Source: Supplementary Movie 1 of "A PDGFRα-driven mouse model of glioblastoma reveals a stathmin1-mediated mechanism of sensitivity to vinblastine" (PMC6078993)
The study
The authors make a mouse model of glioblastoma (a brain cancer) in which tumour cells lack p53 and carry the human receptor PDGFRα. Doxycycline makes the cells produce the ligand PDGF-A, which activates the receptor. They test how cultured tumour cells respond to drugs that act on microtubules.

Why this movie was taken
To follow individual cells in time after adding vinblastine, a microtubule drug (100 nM in the methods), with and without PDGFRα activation. Imaging is phase-contrast time-lapse of living cells, with no fluorescent marker; grey levels show cell shape and texture only. The methods give one image every 20 min for 48 h. A clock in minutes is printed: 0 in the first frame, 450 in the last. The two frames show different fields, so the file may join several clips with the clock restarting; this is unsure. The frames seen do not label the treatment, and an untreated clip may be included. No scale bar is seen.

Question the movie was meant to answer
What do individual cells do over time, in shape, division and survival, under the conditions filmed?

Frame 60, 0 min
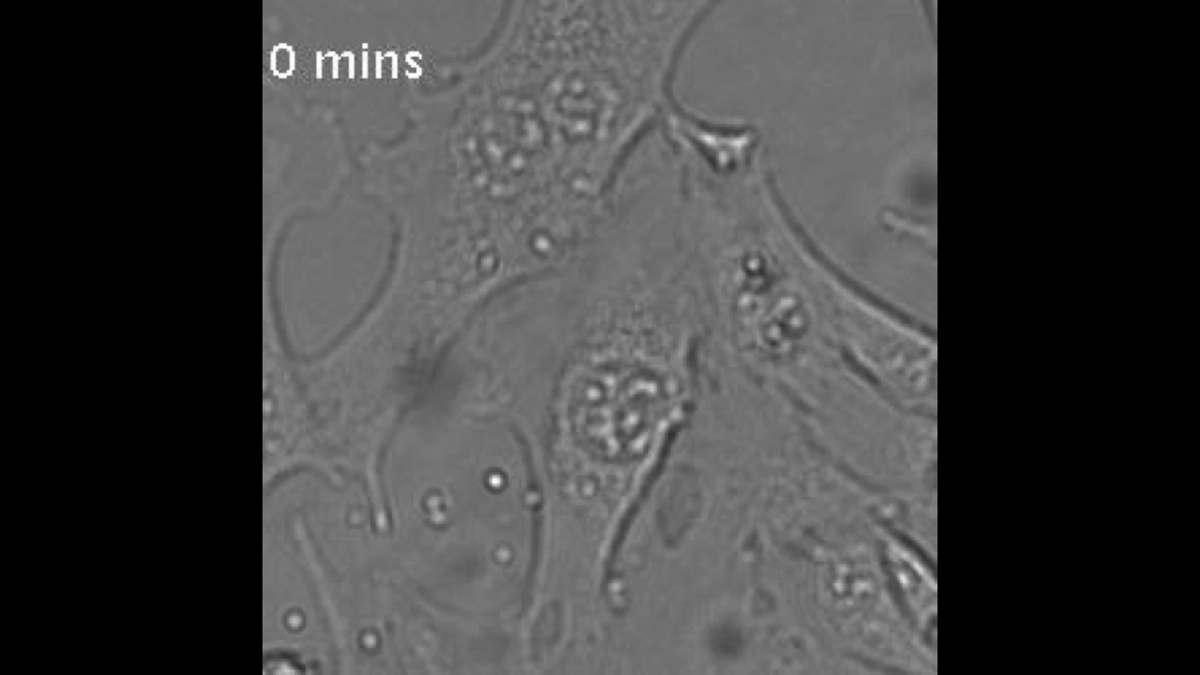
These mouse glioblastoma cells are in or close to interphase, spread flat and attached to the dish; none in view is rounded up for mitosis, and none shows the blebbing or shrinkage of a dying cell. The authors' opening card, "Normal Mitosis", says what this clip was chosen to show. Actomyosin tension probably shapes the cells' margins, which bow smoothly inward between attachment points and enclose a bare, rounded gap beside the upper cell. The central cell has one large nucleus containing several round and curved bodies, which could be nucleoli, heterochromatin or chromatin starting to condense. The upper cell has two adjacent clusters of such bodies, suggesting two nuclei or one lobed nucleus, perhaps from an earlier failed division.

In cycling cells, PDGF-A activates PDGFRα, which signals through the Ras–MAPK and PI3K pathways to favour growth and survival. Microtubules organise the interphase cell, then rebuild as the spindle that separates chromosomes. Vinblastine binds tubulin and disrupts spindle dynamics; in other cells, unattached chromosomes then hold the spindle checkpoint on, so cells stay rounded until they divide, die or slip back into interphase undivided. Without p53, cells that slip can more readily re-enter the cycle as polyploids.

The experiment asks which fate each cell takes and whether receptor signalling changes it. The movie's legend says cells were treated with vinblastine, with and without receptor activation, but this clip carries no treatment label, so the possible second nucleus cannot be credited to drug.

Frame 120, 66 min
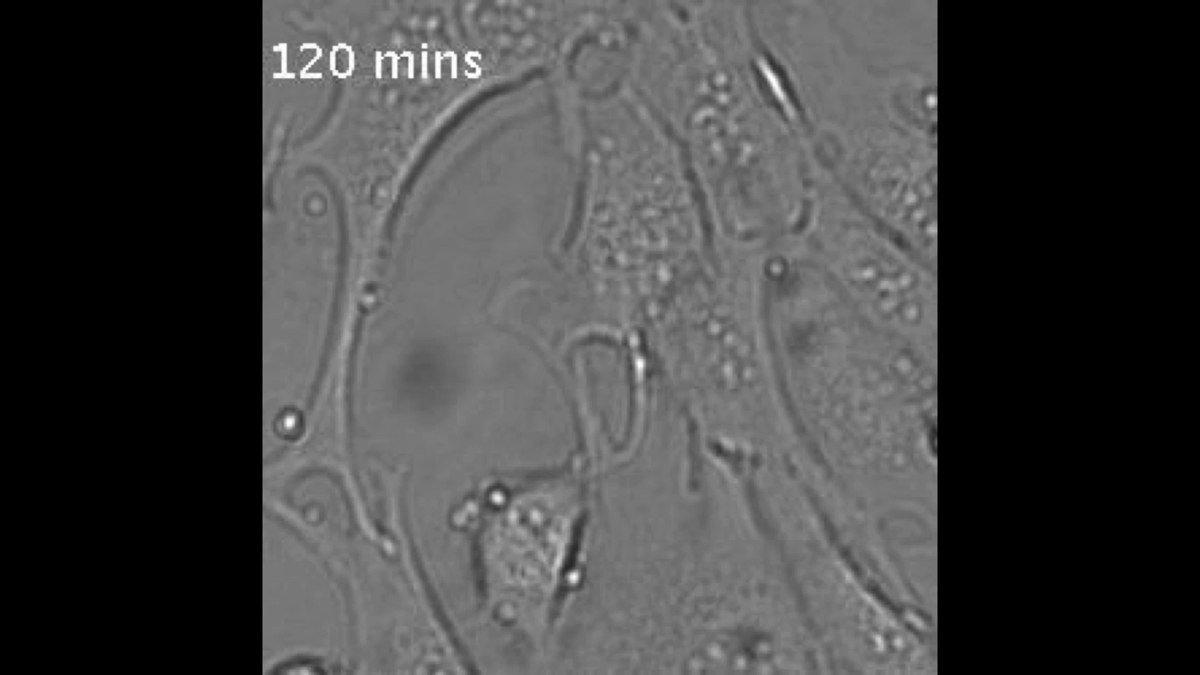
The central cell completes mitosis, so its spindle worked and its checkpoint was satisfied quickly. The rod-like nuclear texture at 20 min on the printed clock suggests condensing chromosomes. By 40 min the cell has pulled in its margins, leaving thin retraction fibres anchored to the dish and neighbours. By 60 min it is rounded, and by 80 min two daughters are joined at a narrow waist, lying roughly along the axis of the fibres, which in other cells help orient the spindle. An actomyosin ring probably cut that waist. At 100 min a thin strand, probably the midbody bridge, still links them; the upper daughter has already flattened, while the lower is still compact.

Rounding to cleavage took about 40 min (20–60 min, given one image every 20 min), with no prolonged arrest. This matches the authors' "Normal Mitosis" card and argues against an effective spindle poison in this cell. It does not show that the clip is untreated: the legend mentions only vinblastine-treated cells, and one fast division could come from a control or from a treated cell dividing before the drug took hold. A right-hand neighbour is also rounded at 60–80 min and flat by 100 min, but its division is not clearly visible.

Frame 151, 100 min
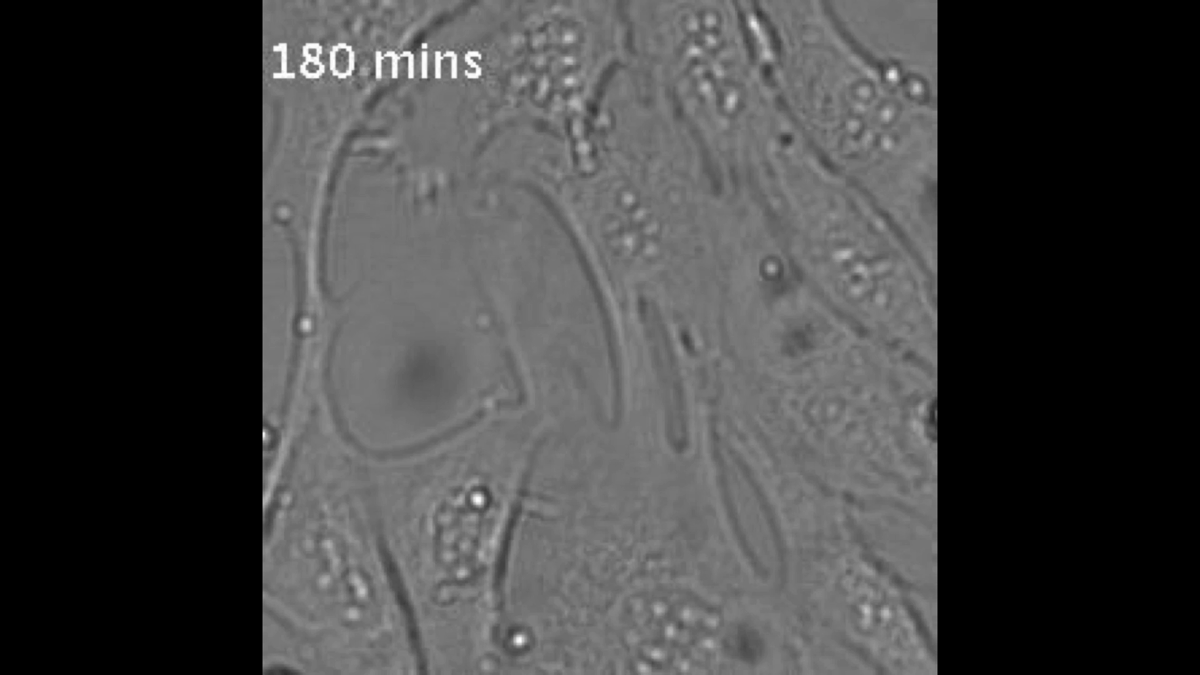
The two daughters return to interphase and move apart, so division has led to two viable, attached cells. At 120 min on the printed clock the lower daughter is still compact, with small blebs at its margin. By 180 min it has flattened against its left neighbour and spans the base of the bare gap with a taut, concave edge, as integrin adhesions and actin-driven spreading probably replace mitotic cortical tension. Its coarse granularity resolves into a cluster of discrete round bodies, suggesting a re-formed nucleus with nucleoli or, in these mouse cells, heterochromatin chromocentres.

The cell I take to be the upper daughter migrates away from its sister. Its rear pulls in sharply between 140 and 160 min, probably by myosin contraction and adhesion release, while a thin lamella advances across the top of the gap. The looped tail between the sisters has gone by 160 min; abscission is likely, but the cut itself is unresolved.

No cell clearly rounds up or dies here, and neither daughter looks arrested.

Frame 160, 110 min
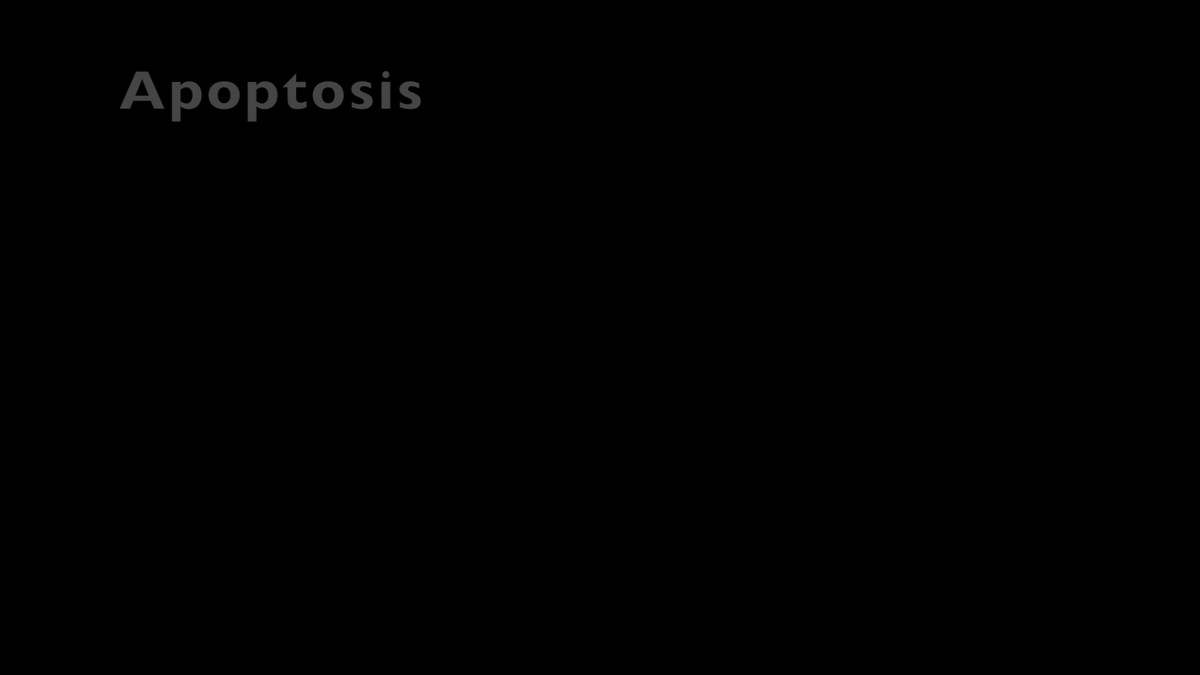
No cells are in view, so nothing new can be said about the two daughters, last seen flat and in interphase at 180 min on the printed clock. The authors' new title card, "Apoptosis", follows "Normal Mitosis", so the file is sorted by cell fate. The division just followed was therefore chosen as an example of successful mitosis; its speed says little about how common that outcome is or what treatment that cell had.

In other cells held in mitosis by microtubule drugs, slow loss of the survival protein MCL-1 can let BAX and BAK permeabilise mitochondria and activate caspases, even without p53 (MCL-1 as a death timer: PMC4868679). The cell to come should show whether death follows prolonged rounding, by violent blebbing and shrinkage without cleavage, or strikes from interphase.

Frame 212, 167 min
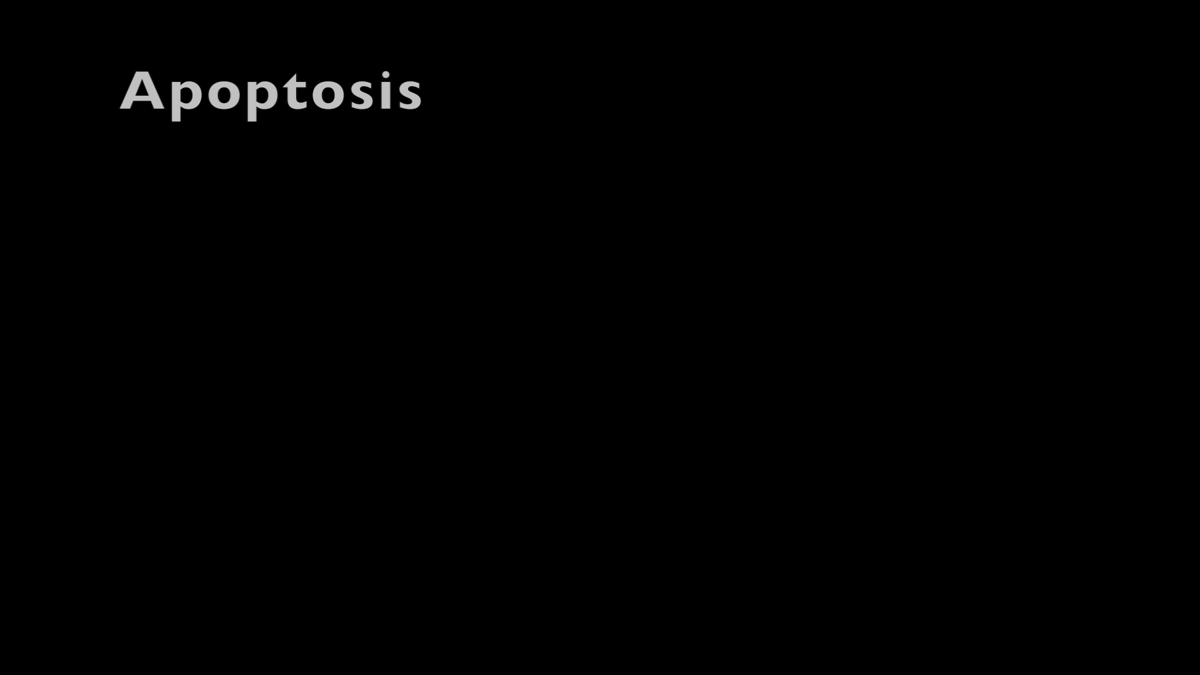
No cells appear in this interval; the authors' "Apoptosis" card only brightens and begins to fade, so the tumour cells' behaviour is unchanged as far as this movie shows. The minutes counted here are not time lived by any cell, and the next clip's own clock will have to supply the timing of death.

The card gives the authors' classification, not evidence of mechanism. Phase contrast can show shrinkage, blebbing, fragmentation and loss of adhesion, but not caspase activity. In other cells, caspase-cleaved ROCK1 drives actomyosin contraction and so blebbing (PMC8087448), whereas necrotic cells tend to swell and lose contrast. Blebbing alone will not be enough, since the daughter cell blebbed briefly after cleavage and then respread; a dying cell should fail to recover. The legend says the cells were treated with vinblastine, with and without receptor activation, but no clip is labelled and no control for this one is shown, so a death could not be credited to the drug or to receptor signalling from the movie alone.

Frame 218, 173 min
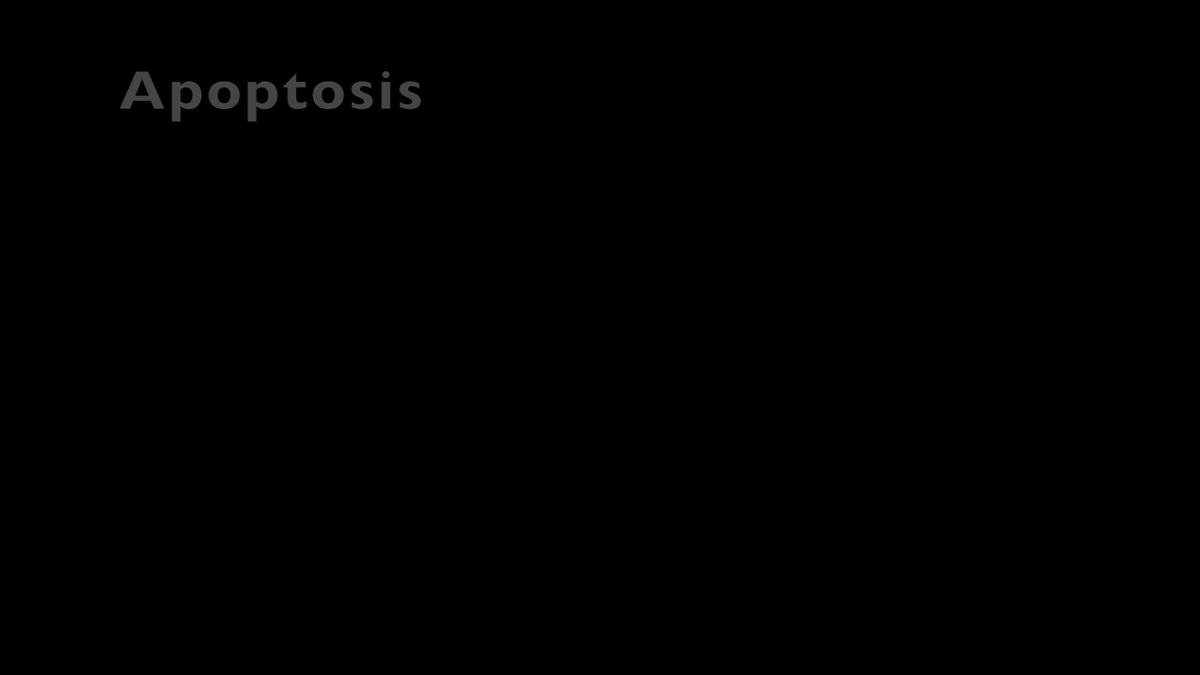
No tumour cell is in view while the authors' "Apoptosis" card fades out, so this interval shows nothing new about survival, division or the response to drug, and no time passes for any cell.

One limit matters for the clip to come. In other cells, a single bleb swells and retracts within a minute or two, while the whole sequence of contraction, blebbing and fragmentation often takes from under an hour to a few hours. The cells were recorded every 20 min at best, and a clip thinned further could step over most of that sequence, so the movie may show only the states before and after a death. Rounding alone will also be ambiguous, since both mitotic and dying cells pull away from the dish. What the cell did just before, and whether it later divides, respreads or breaks up, will have to tell them apart.

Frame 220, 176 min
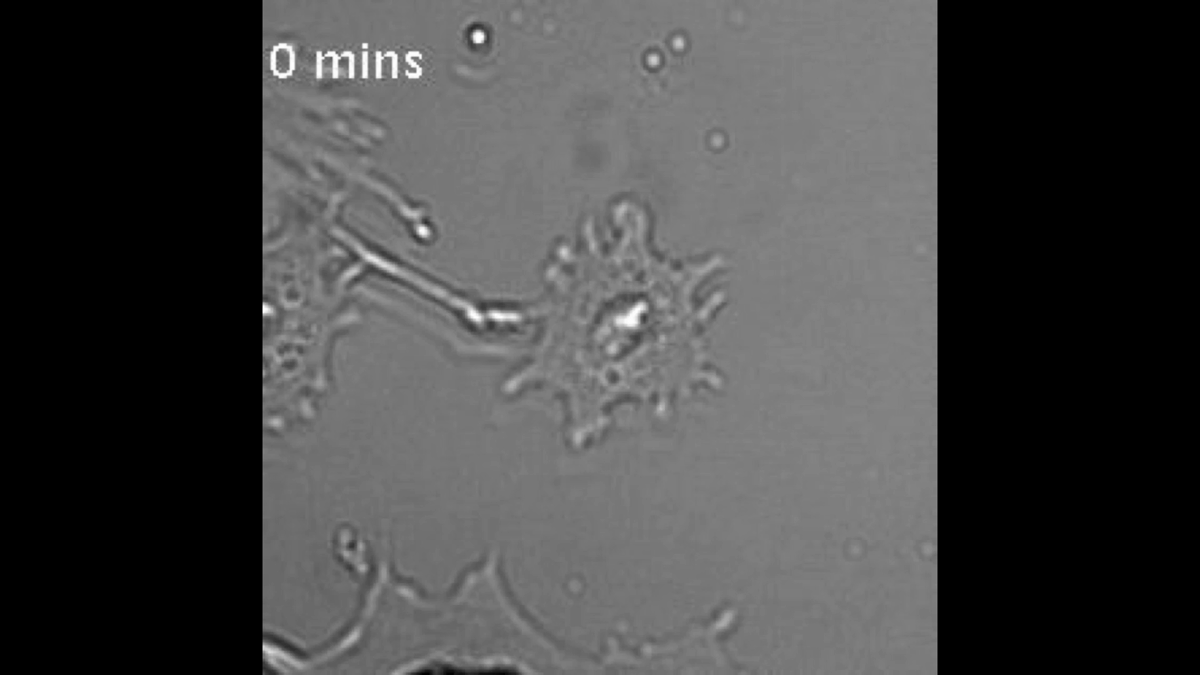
A new clip begins, and the central tumour cell is still alive and attached at 0 min on its own clock: it lies flat, neither rounded for mitosis nor shrunken and fragmented. It extends short, blunt protrusions around almost its whole edge, with no dominant leading lamella, so it looks unpolarised. In other cells, microtubule loss releases GEF-H1, which activates RhoA, raises contractility and weakens front–rear polarity. Vinblastine could therefore produce this shape, but so could incomplete spreading or partial retraction.

A highly refractile clump sits inside a dark-rimmed oval near its centre. This may be a thickened nuclear region, condensing chromatin or overlying material; one frame cannot separate these, so it is not evidence of apoptosis.

The left neighbour has a similarly fringed edge and sends a straight, thick process toward the central cell, though contact is unclear. The lower cell keeps smooth, concave margins between attachments, so the fringed form is not universal. Which cell will die is not yet shown.

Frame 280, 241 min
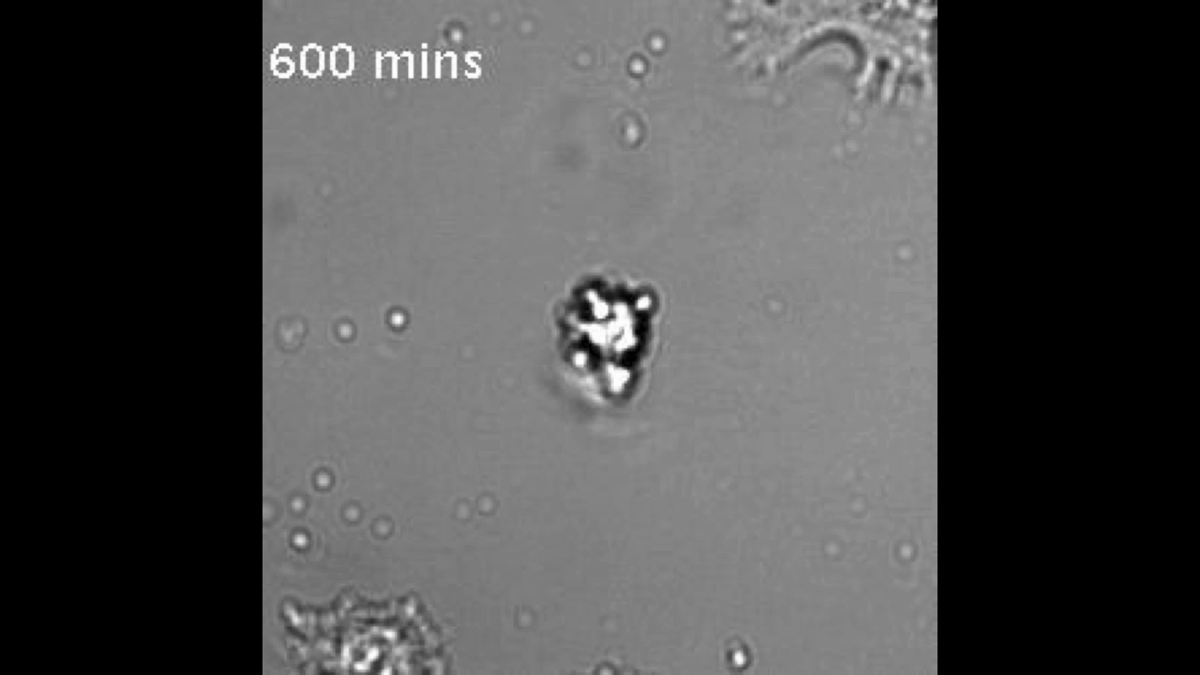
The central tumour cell rounds up, is never seen to divide and then dies, probably after a prolonged mitotic arrest. At 100 min on its own clock it is still flat, its protrusions shortened to a beaded rim. By 200 min it is a smooth, highly refractile sphere, and it is undivided at 300, 400 and 500 min. That is at least 300 min rounded, against about 40 min from rounding to cleavage in the earlier division, although images 100 min apart could miss a brief, failed furrow. By 600 min it is a lumpy mass with large blebs, no wider than the sphere was, so death showed itself in under 100 min after a long, stable wait.

This order fits a checkpoint held on by a faulty spindle until survival proteins run down and caspases fire, though neither chromosomes nor caspases are visible here, and rounding from interphase is not excluded.

The lower neighbour, smooth-edged at 0 min, puts out blunt protrusions by 100 min and stays fringed and attached while it is in view, so fringing need not precede rapid rounding or death. That would suit progressive microtubule loss, but the clip has no treatment label. By 100 min the left neighbour shows only a deep dark rim at the edge of view, so it may have rounded too.

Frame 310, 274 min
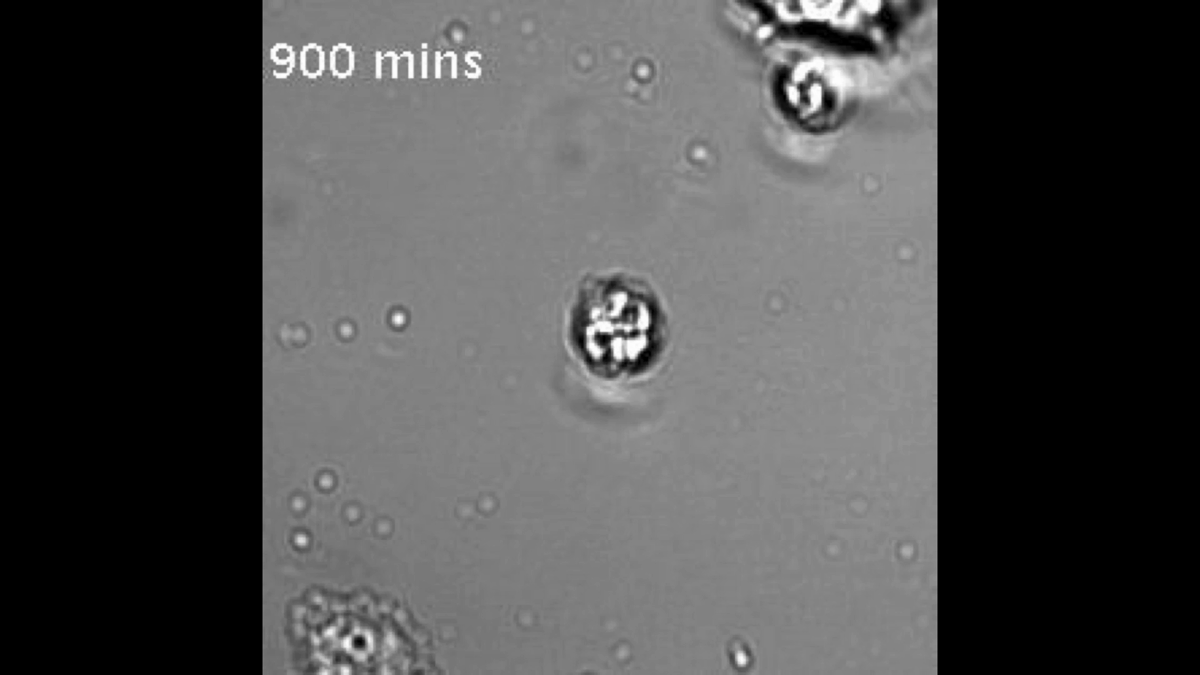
The central cell stays dead or dying: after its blebbing phase it settles into a rounded corpse and neither respreads nor divides by 900 min on its own clock. By 700 min its lobes have given way to a nearly smooth, single outline around coarse, highly refractile clumps, which persist at 800 min. By 900 min the rim is rougher and more granular. Its outline stays nearly as wide as the arrested sphere's, so the cell had been covered in blebs rather than broken into separate bodies. The blebs probably subsided as ATP and actomyosin contraction failed. In other cultures lacking phagocytes, apoptotic remains eventually leak (secondary necrosis), and the roughened rim may be an early sign.

A cell at the lower left, distinct from the lower neighbour that has gone from view, remains attached, flat and fringed throughout, so death is not synchronous. The neighbour at the upper right, flat and fringed at 800 min, appears thick and refractile by 900 min; it may be rounding up, but it is mostly out of view. A loose round body, probably a dead cell, lies on the other side of the field at 700–800 min; the similar body beside this neighbour at 900 min may be the same one after drifting.

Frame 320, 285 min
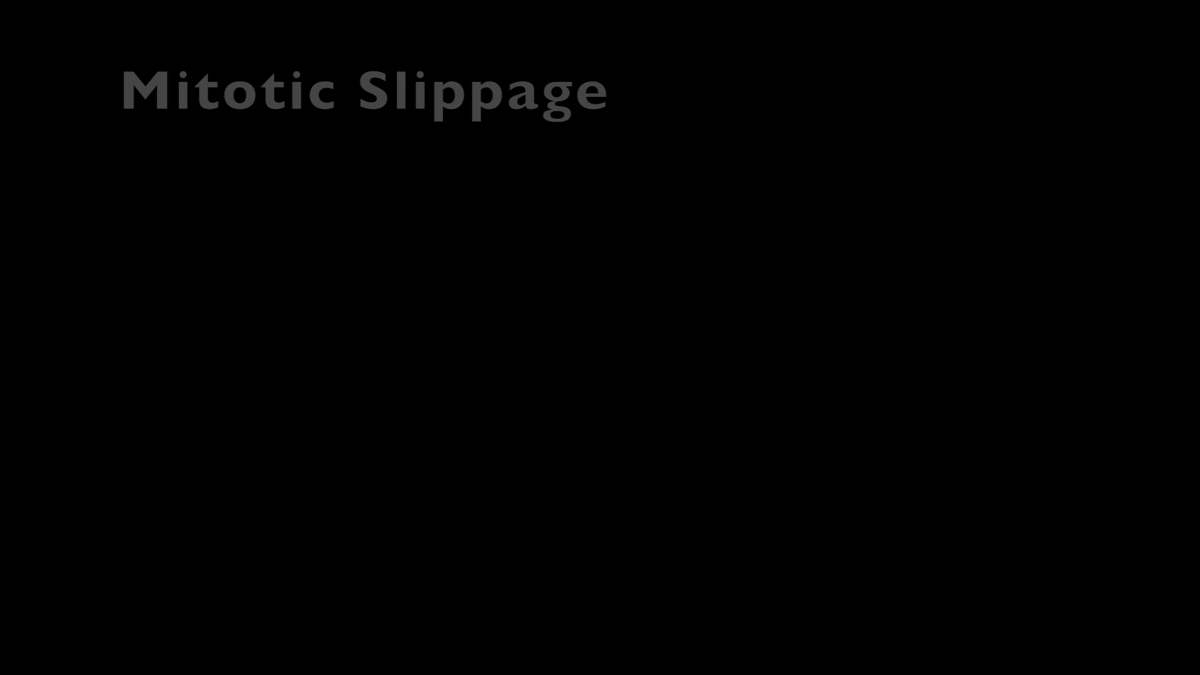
No tumour cells are in view, so this interval adds nothing on survival or division, and the upper-right neighbour's possible rounding was left unresolved when the last clip ended. The authors' third card, "Mitotic Slippage", after "Normal Mitosis" and "Apoptosis", completes a set sorted by fate. It makes mitotic arrest plausible in this experiment, since death and slippage are the two usual exits from such an arrest, but labelling another cell as slipped is not evidence that the dead cell itself was in mitosis.

In other cells, slippage happens when cyclin B1 is slowly degraded although the spindle checkpoint is still on. Cdk1 activity then falls below the level needed to hold mitosis before death signalling reaches its own threshold (PMC4868679). The cell to come should therefore stay rounded for a long time, then respread as one cell without cleaving, probably with several small nuclei as envelopes re-form around scattered chromosomes. A furrow that forms and then regresses would instead mean failed cytokinesis.

